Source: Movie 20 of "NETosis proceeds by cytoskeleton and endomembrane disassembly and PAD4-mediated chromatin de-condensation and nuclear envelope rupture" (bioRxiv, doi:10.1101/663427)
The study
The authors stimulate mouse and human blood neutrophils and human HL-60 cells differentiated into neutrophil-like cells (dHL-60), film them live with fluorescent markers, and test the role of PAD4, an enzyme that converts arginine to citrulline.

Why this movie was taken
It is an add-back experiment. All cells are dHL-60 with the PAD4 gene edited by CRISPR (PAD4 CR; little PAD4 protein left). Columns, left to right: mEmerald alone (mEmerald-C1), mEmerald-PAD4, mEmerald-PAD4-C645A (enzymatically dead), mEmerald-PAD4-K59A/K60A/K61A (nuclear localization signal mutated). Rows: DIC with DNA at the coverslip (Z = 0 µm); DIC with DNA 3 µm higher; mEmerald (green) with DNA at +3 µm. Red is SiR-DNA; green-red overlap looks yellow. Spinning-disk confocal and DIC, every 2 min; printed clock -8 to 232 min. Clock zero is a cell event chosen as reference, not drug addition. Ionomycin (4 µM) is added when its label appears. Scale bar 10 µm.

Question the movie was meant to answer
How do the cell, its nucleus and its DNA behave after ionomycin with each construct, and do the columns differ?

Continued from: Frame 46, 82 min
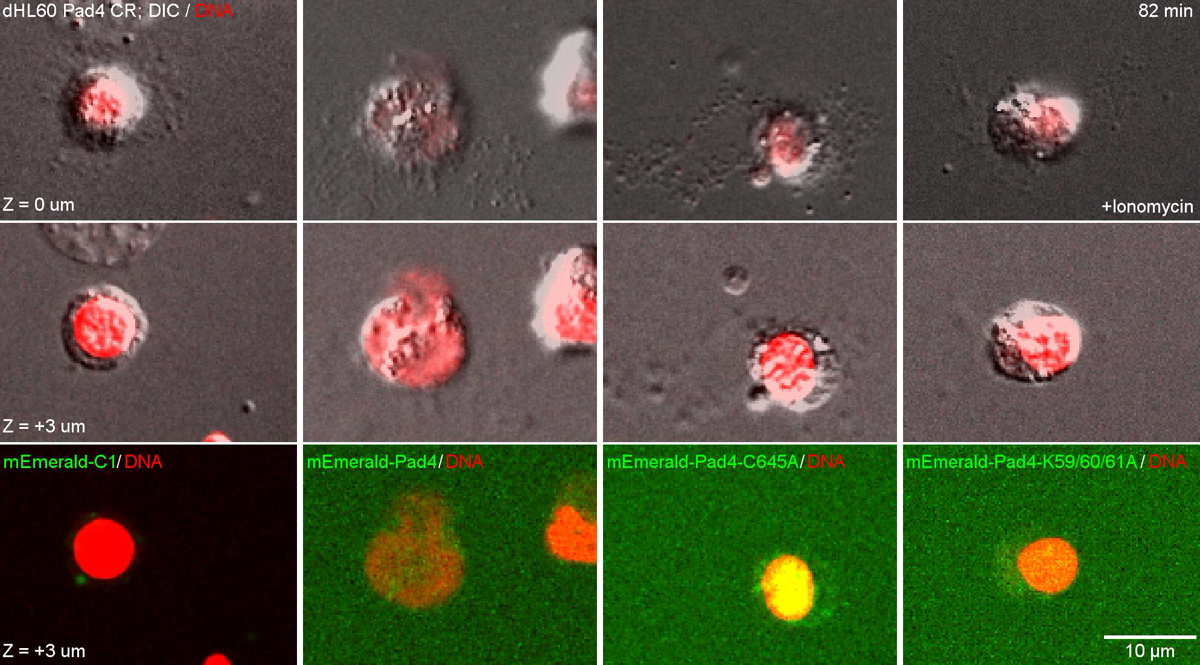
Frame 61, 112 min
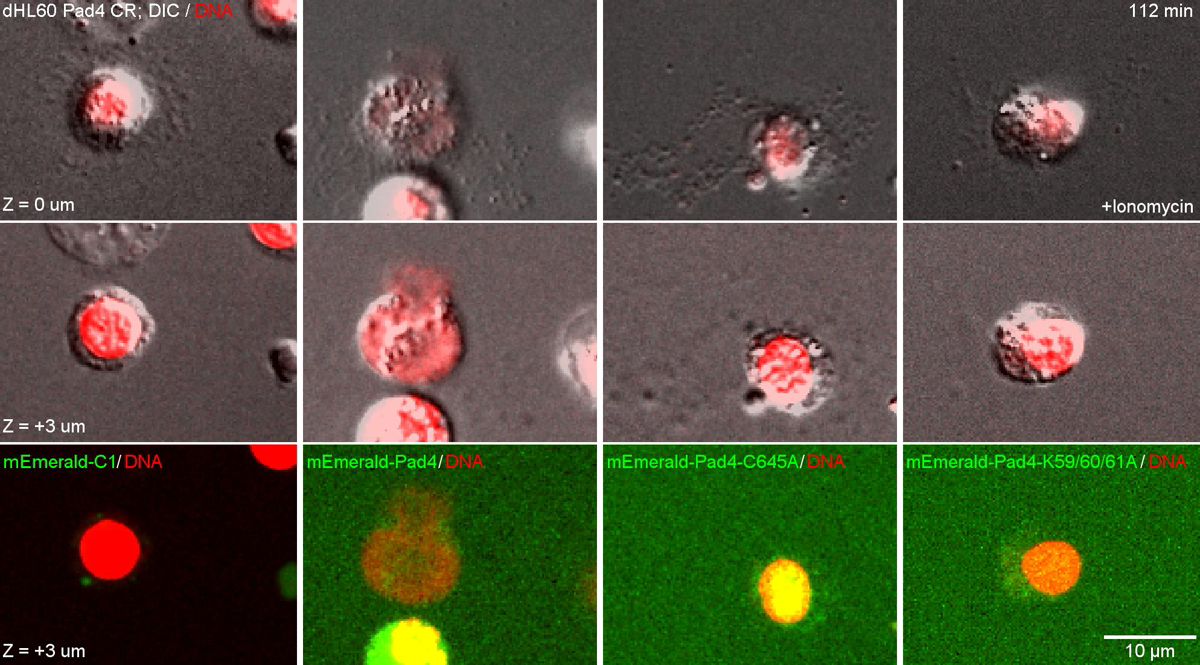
The four followed cells show no new rupture or decondensation, but the PAD4 cell's released chromatin is still spreading. About 90 min after rupture its single lobe has reached some 34 µm², from 31 µm² at 82 min, and has dimmed a little more. It stays joined to the remnant, so the chromatin is probably anchored there while it slowly unwinds. The other three keep compact, smooth-edged nuclei, and C645A remains concentrated over its DNA.

A small mEmerald-filled speck persists beside the lysed mEmerald-only cell. It is probably a resealed vesicle holding trapped cytosol, which supports reading the cell's own loss of mEmerald as leakage.

At 98 min a neighbour in the C645A column has a smooth sphere of faint DNA haze with one compact ball, perhaps a swollen bleb on a dying cell.

By 112 min a rounded neighbour has entered the PAD4 column with bright cytoplasmic and nuclear PAD4 around a compact, off-centre nucleus. Its retained protein implies an intact plasma membrane. Even abundant wild-type PAD4 has therefore not opened every cell's chromatin; uneven calcium loading or enzyme activation could explain this, though its history is unknown.

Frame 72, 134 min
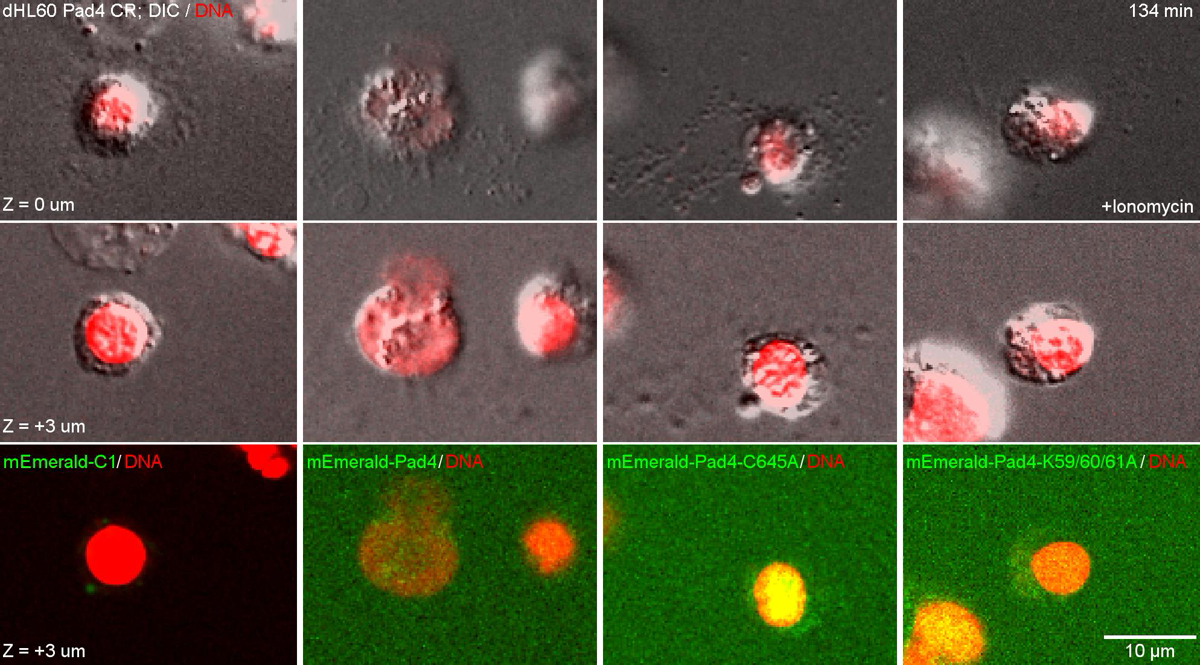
The followed cells show no new rupture, and the PAD4 cell's released lobe keeps creeping outward, from about 34 to 38 µm², nearly two hours after rupture. The other three keep compact nuclei, and C645A stays over its DNA.

The drifting neighbours include one with diffuse DNA. At 122 min a body at least 12 µm across enters the PAD4 column, with even, faint DNA and mEmerald signal in a smooth sphere beside granular material and one tiny compact speck. It could be a second cell whose chromatin opened, or a swollen bleb on a dying cell, as similar spheres beside the other PAD4 mutants suggest.

At 124–126 min a DNA-free cluster of rounded lobes, bright in the mEmerald channel, passes the K59A/K60A/K61A cell. It is probably a sealed cytoplasmic fragment or bleb cluster still holding mutant protein, though autofluorescent debris is possible. A small body with a compact DNA spot beside the mEmerald-only cell then could be apoptotic or fragmented.

By 134 min, a neighbour in the PAD4 column has compact DNA and little cytoplasmic mEmerald: a low expresser, or lysed without opening its chromatin.

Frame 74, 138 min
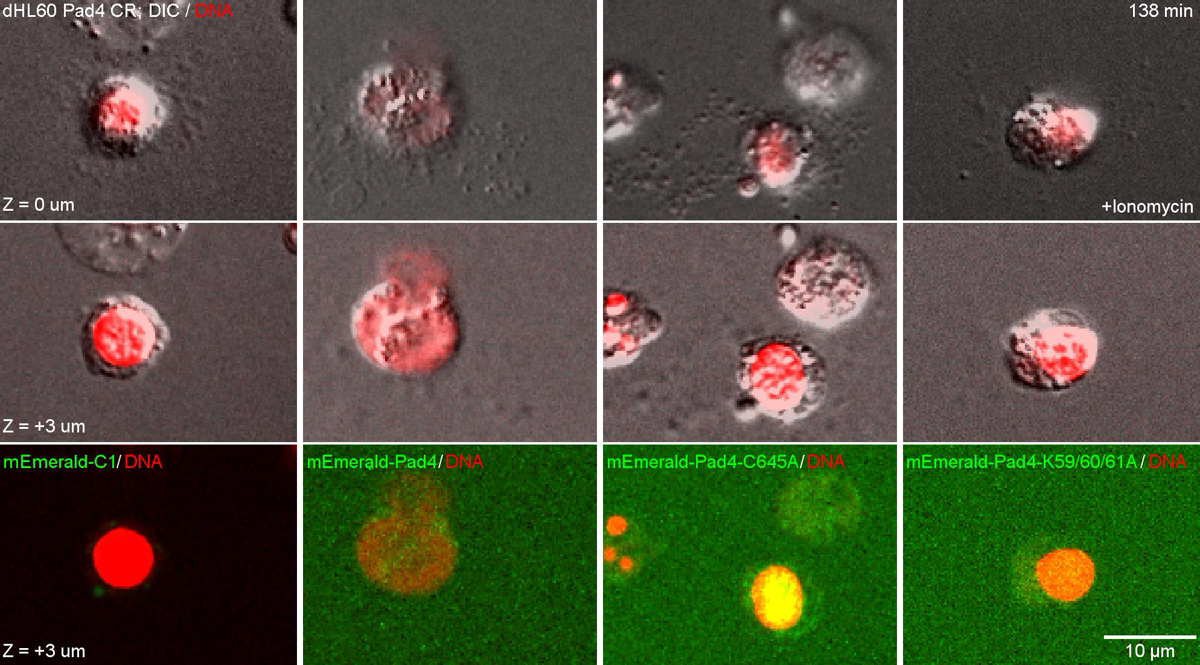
The four followed cells stay in their end states: the PAD4 cell's decondensed chromatin still forms a body with one lobe, the other three nuclei remain compact, and C645A stays over its DNA. The PAD4 and K59A/K60A/K61A neighbours have drifted off by 136 min, so the attached remnants outlast their loosely held neighbours.

Two cells newly arrived beside the C645A cell at 138 min show other fates. One is a lobed, blebby body whose DNA is packed into several small, separate round masses. This resembles apoptotic nuclear fragmentation, a known outcome of sustained calcium overload, and differs from the diffuse swelling of the PAD4 cell. Its history is unseen, so it may have been dying before ionomycin.

The other is rounded and granular, with a faint, diffuse mEmerald-channel signal but no compact DNA in this plane. Its nucleus may lie at another height, or it may be an anucleate fragment or dead, autofluorescent cell. Nothing shows that it released DNA.

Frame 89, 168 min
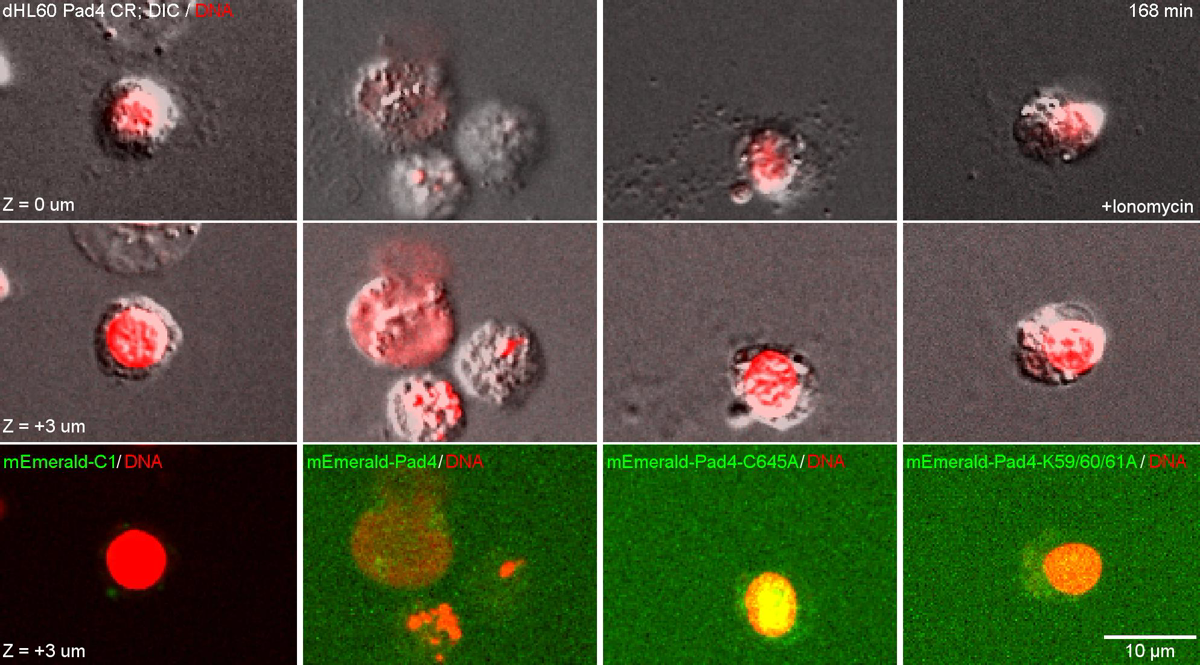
The PAD4 cell's chromatin is still slowly spreading nearly two and a half hours after rupture: its tethered lobe grows from about 38 to 45 µm² and dims, with no fresh burst. The other three nuclei stay compact, and C645A remains over its DNA. The K59A/K60A/K61A remnant carries an enlarging thin-walled, DNA-free blister, so part of its membrane still seals fluid and probably swells osmotically.

The drifting neighbours mostly show condensed or fragmented DNA. By 168 min, one beside the PAD4 remnant has its DNA in irregular clumps, and another, granular, has a single small piece. Both look more like apoptotic or degenerating cells than NETosis, though their histories are unseen. Granular bodies passing the C645A cell at 152 and 164 min carry only tiny DNA spots, making a dying cell likelier for the similar one at 138 min.

At 158 min a small, notched body packed with mEmerald-PAD4 passes without detectable DNA in this plane. It is probably a sealed cytoplasmic fragment, showing that PAD4 can remain trapped where there is no chromatin to act on.

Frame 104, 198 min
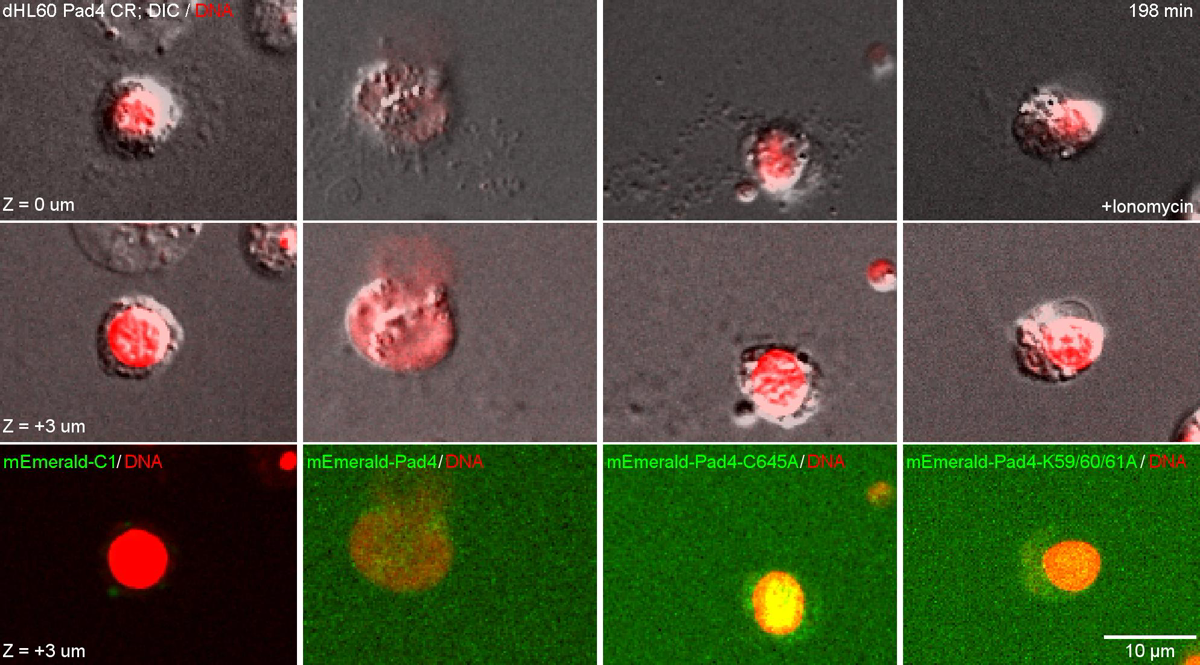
The followed cells show that opened and unopened chromatin behave differently even three hours after rupture: the PAD4 cell's tethered lobe keeps spreading, from about 45 to 52 µm², while the other three nuclei stay compact with C645A still over its DNA.

The drifting neighbours complicate a clean split between columns. At 184 min, a cell beside the C645A remnant has dim, diffuse DNA spilling below its granular body and a short DNA-containing strand, with only weak mEmerald signal. It resembles decondensed, partly released chromatin, perhaps from residual endogenous PAD4, a PAD4-independent route or damage, though defocus could exaggerate the spread. A smooth, faint DNA mass about 9 µm or more across passes the mEmerald-only cell then, much like the PAD4-column body at 122 min, so such swollen bodies are not specific to restored PAD4.

Conversely, neighbours at 178 min (C645A) and 192 min (PAD4) have strong mEmerald over compact, round nuclei. Nuclear wild-type PAD4 therefore does not ensure chromatin opening; its activation probably matters too, but these cells' histories are unseen.

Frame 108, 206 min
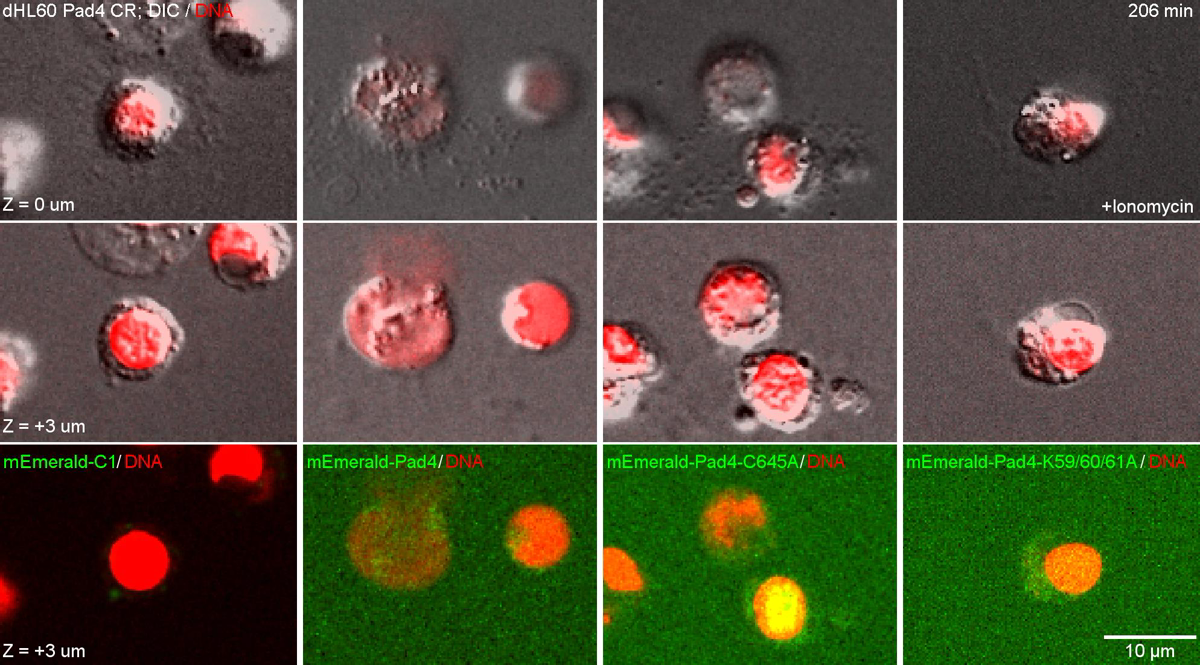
The four followed cells remain in their end states: the PAD4 cell's chromatin is still a diffuse body with one lobe, and the other three nuclei stay compact, with C645A still over its DNA.

The drifting neighbours show that membrane failure is not synchronous. At 202 min a smooth, round cell touching the K59A/K60A/K61A remnant holds abundant cytoplasmic mutant beside compact DNA at one side, so its plasma membrane is probably intact more than three hours after ionomycin. It may have taken up less calcium or repaired its membrane better.

Beside the C645A remnant at 202 min, an enlarged cell has patchy DNA signal across most of its body. That could be partial decondensation without catalytic PAD4, but fragmentation or dye in a dying cytoplasm fits too, and no DNA escapes. At 206 min, a neighbour of the mEmerald-only cell has a crescent-shaped nucleus, probably indented by a DNA-free vacuole. The PAD4 neighbour's nucleus is compact and notched, again unopened.

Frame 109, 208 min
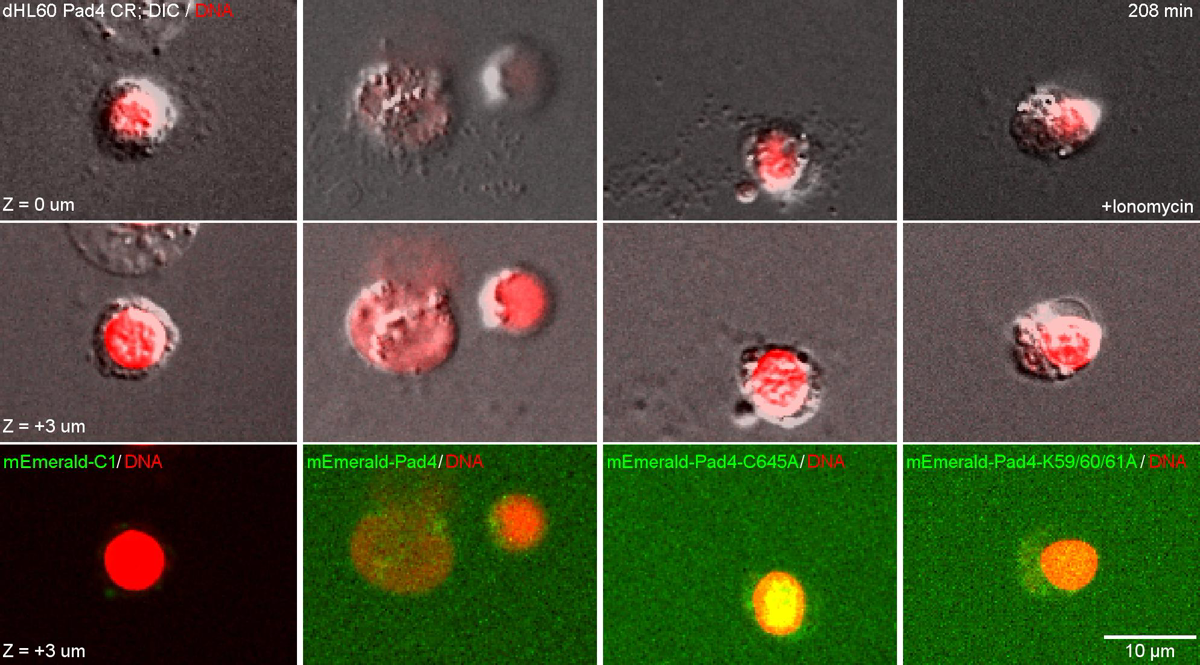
The four followed cells barely change over these two minutes, and what does change comes from loosely held neighbours moving. The C645A neighbour with patchy DNA is gone without leaving any DNA behind, so its departure reads as detachment or drift rather than rupture, and whether its chromatin was opening stays unresolved. The C645A remnant keeps its place, with C645A still concentrated within its compact nucleus. The crescent-nucleus neighbour of the mEmerald-only cell has also left.

The PAD4 neighbour shifts about 2 µm toward the NETotic remnant. Its DNA is much fainter at the coverslip than 3 µm higher, so it is probably barely attached. Its compact nucleus looks slightly smaller and less deeply notched, which turning or a change in height could explain; it has not decondensed, even beside released chromatin.

The K59A/K60A/K61A remnant keeps its thin-walled, DNA-free blister. The faint mEmerald-channel haze beside its nucleus is stronger than just after lysis, and so is the DNA-channel haze there. Leftover mutant alone should not brighten, so growing autofluorescence or dye binding in the debris is likelier, though some trapped mutant may contribute.

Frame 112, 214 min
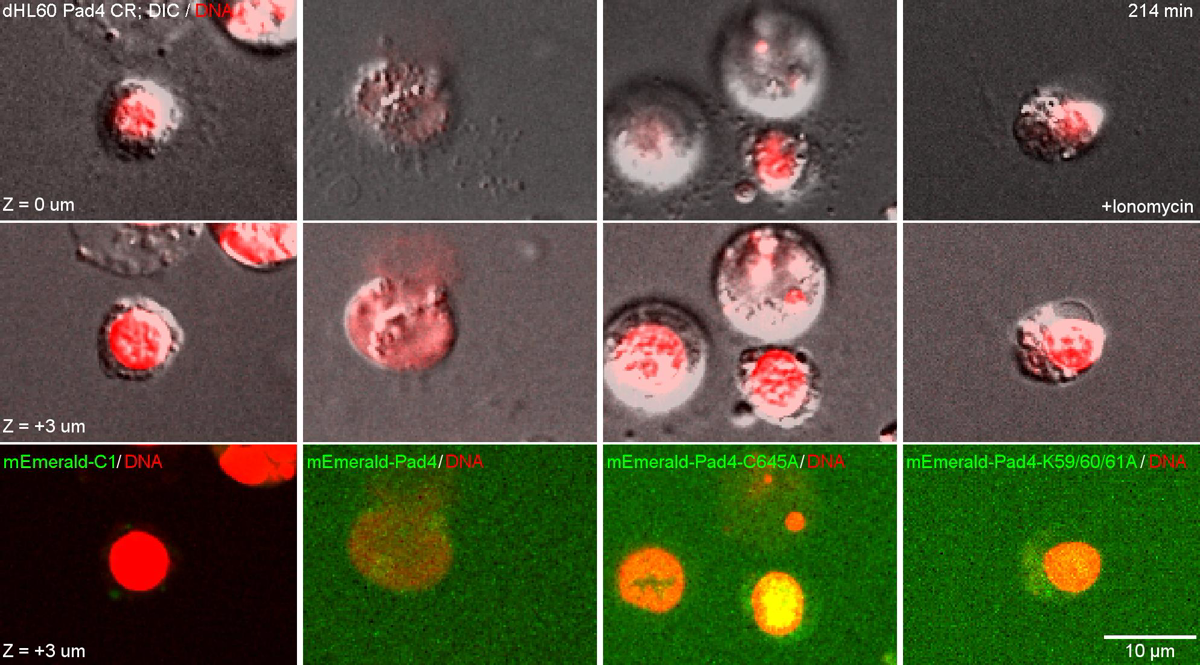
The four followed cells hold their end states, while loosely attached neighbours drift past without visibly releasing DNA. The PAD4 neighbour is gone by 210 min and leaves no DNA behind, so it detached with its nucleus still compact, supporting my reading that it was barely attached.

Two smooth, swollen-looking round cells reach the C645A remnant by 212 min. At 214 min one keeps a rounded nucleus with a central DNA-poor cleft, probably a fold or the gap between lobes. The other shows only small DNA spots over a faint haze. A similarly placed cell had a larger DNA mass two minutes earlier, but rolling, a height change or replacement by another cell is likelier than nuclear breakup that fast. Their smooth margins contrast with the lysed remnant's rough one, suggesting intact membranes, although their weak mEmerald could mean low expression or leakage.

The mEmerald-only column's newcomer at 214 min has a broad, dense nucleus that is only partly in view, so its chromatin state is unclear.

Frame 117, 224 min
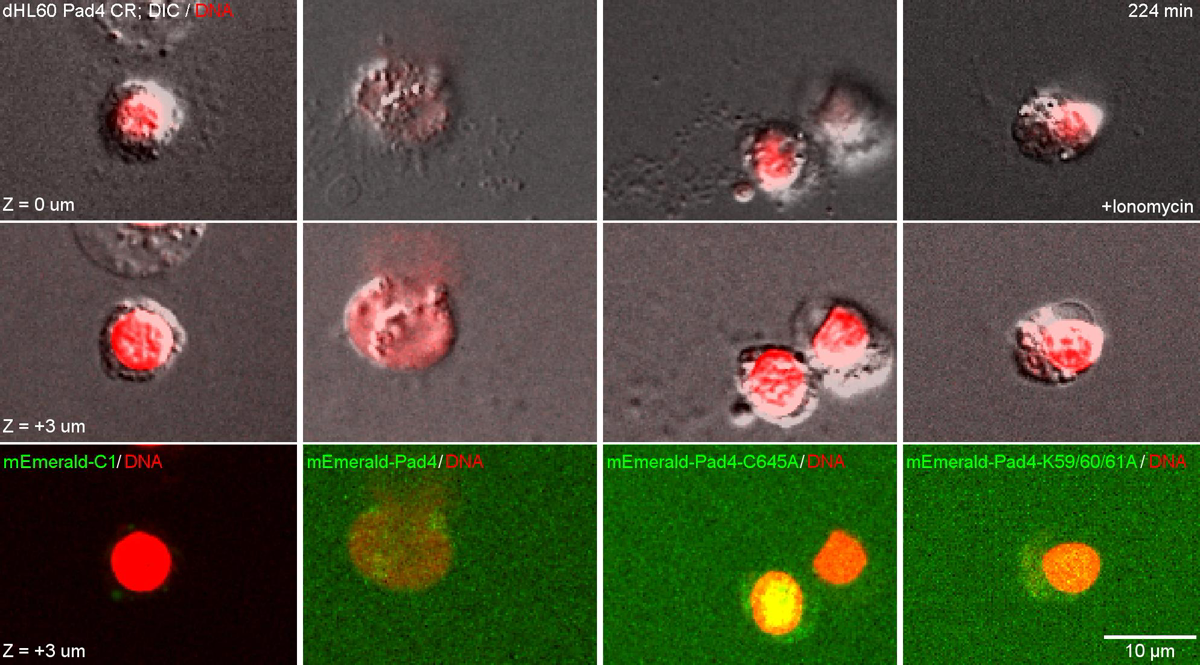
The strongest evidence still comes from the four followed cells: only the PAD4 cell has diffuse chromatin with an escaped lobe, now wider and fainter at about 60 µm², while C645A remains concentrated over a compact nucleus. Small membrane remnants beside the C645A cell stay fixed to the coverslip as neighbours come and go, so they are probably adherent retraction debris.

Those neighbours again blur the split between columns. At 220 min near the C645A remnant a smooth sphere, hazed evenly with DNA signal, sits beside granular material and holds one compact ball. At 222 min another large body, only partly in view, is filled with smooth, diffuse signal. Similar spheres have passed in all four columns, so they are probably swollen blebs or ghosts of degenerating cells filled with dilute DNA or dye, the ball being pyknotic chromatin. Chromatin decondensed without catalytic PAD4 remains possible, and their histories are unseen.

By 224 min a different neighbour touches the remnant, its nucleus compact and angular with little mEmerald, so it may be a low expresser or have leaked.

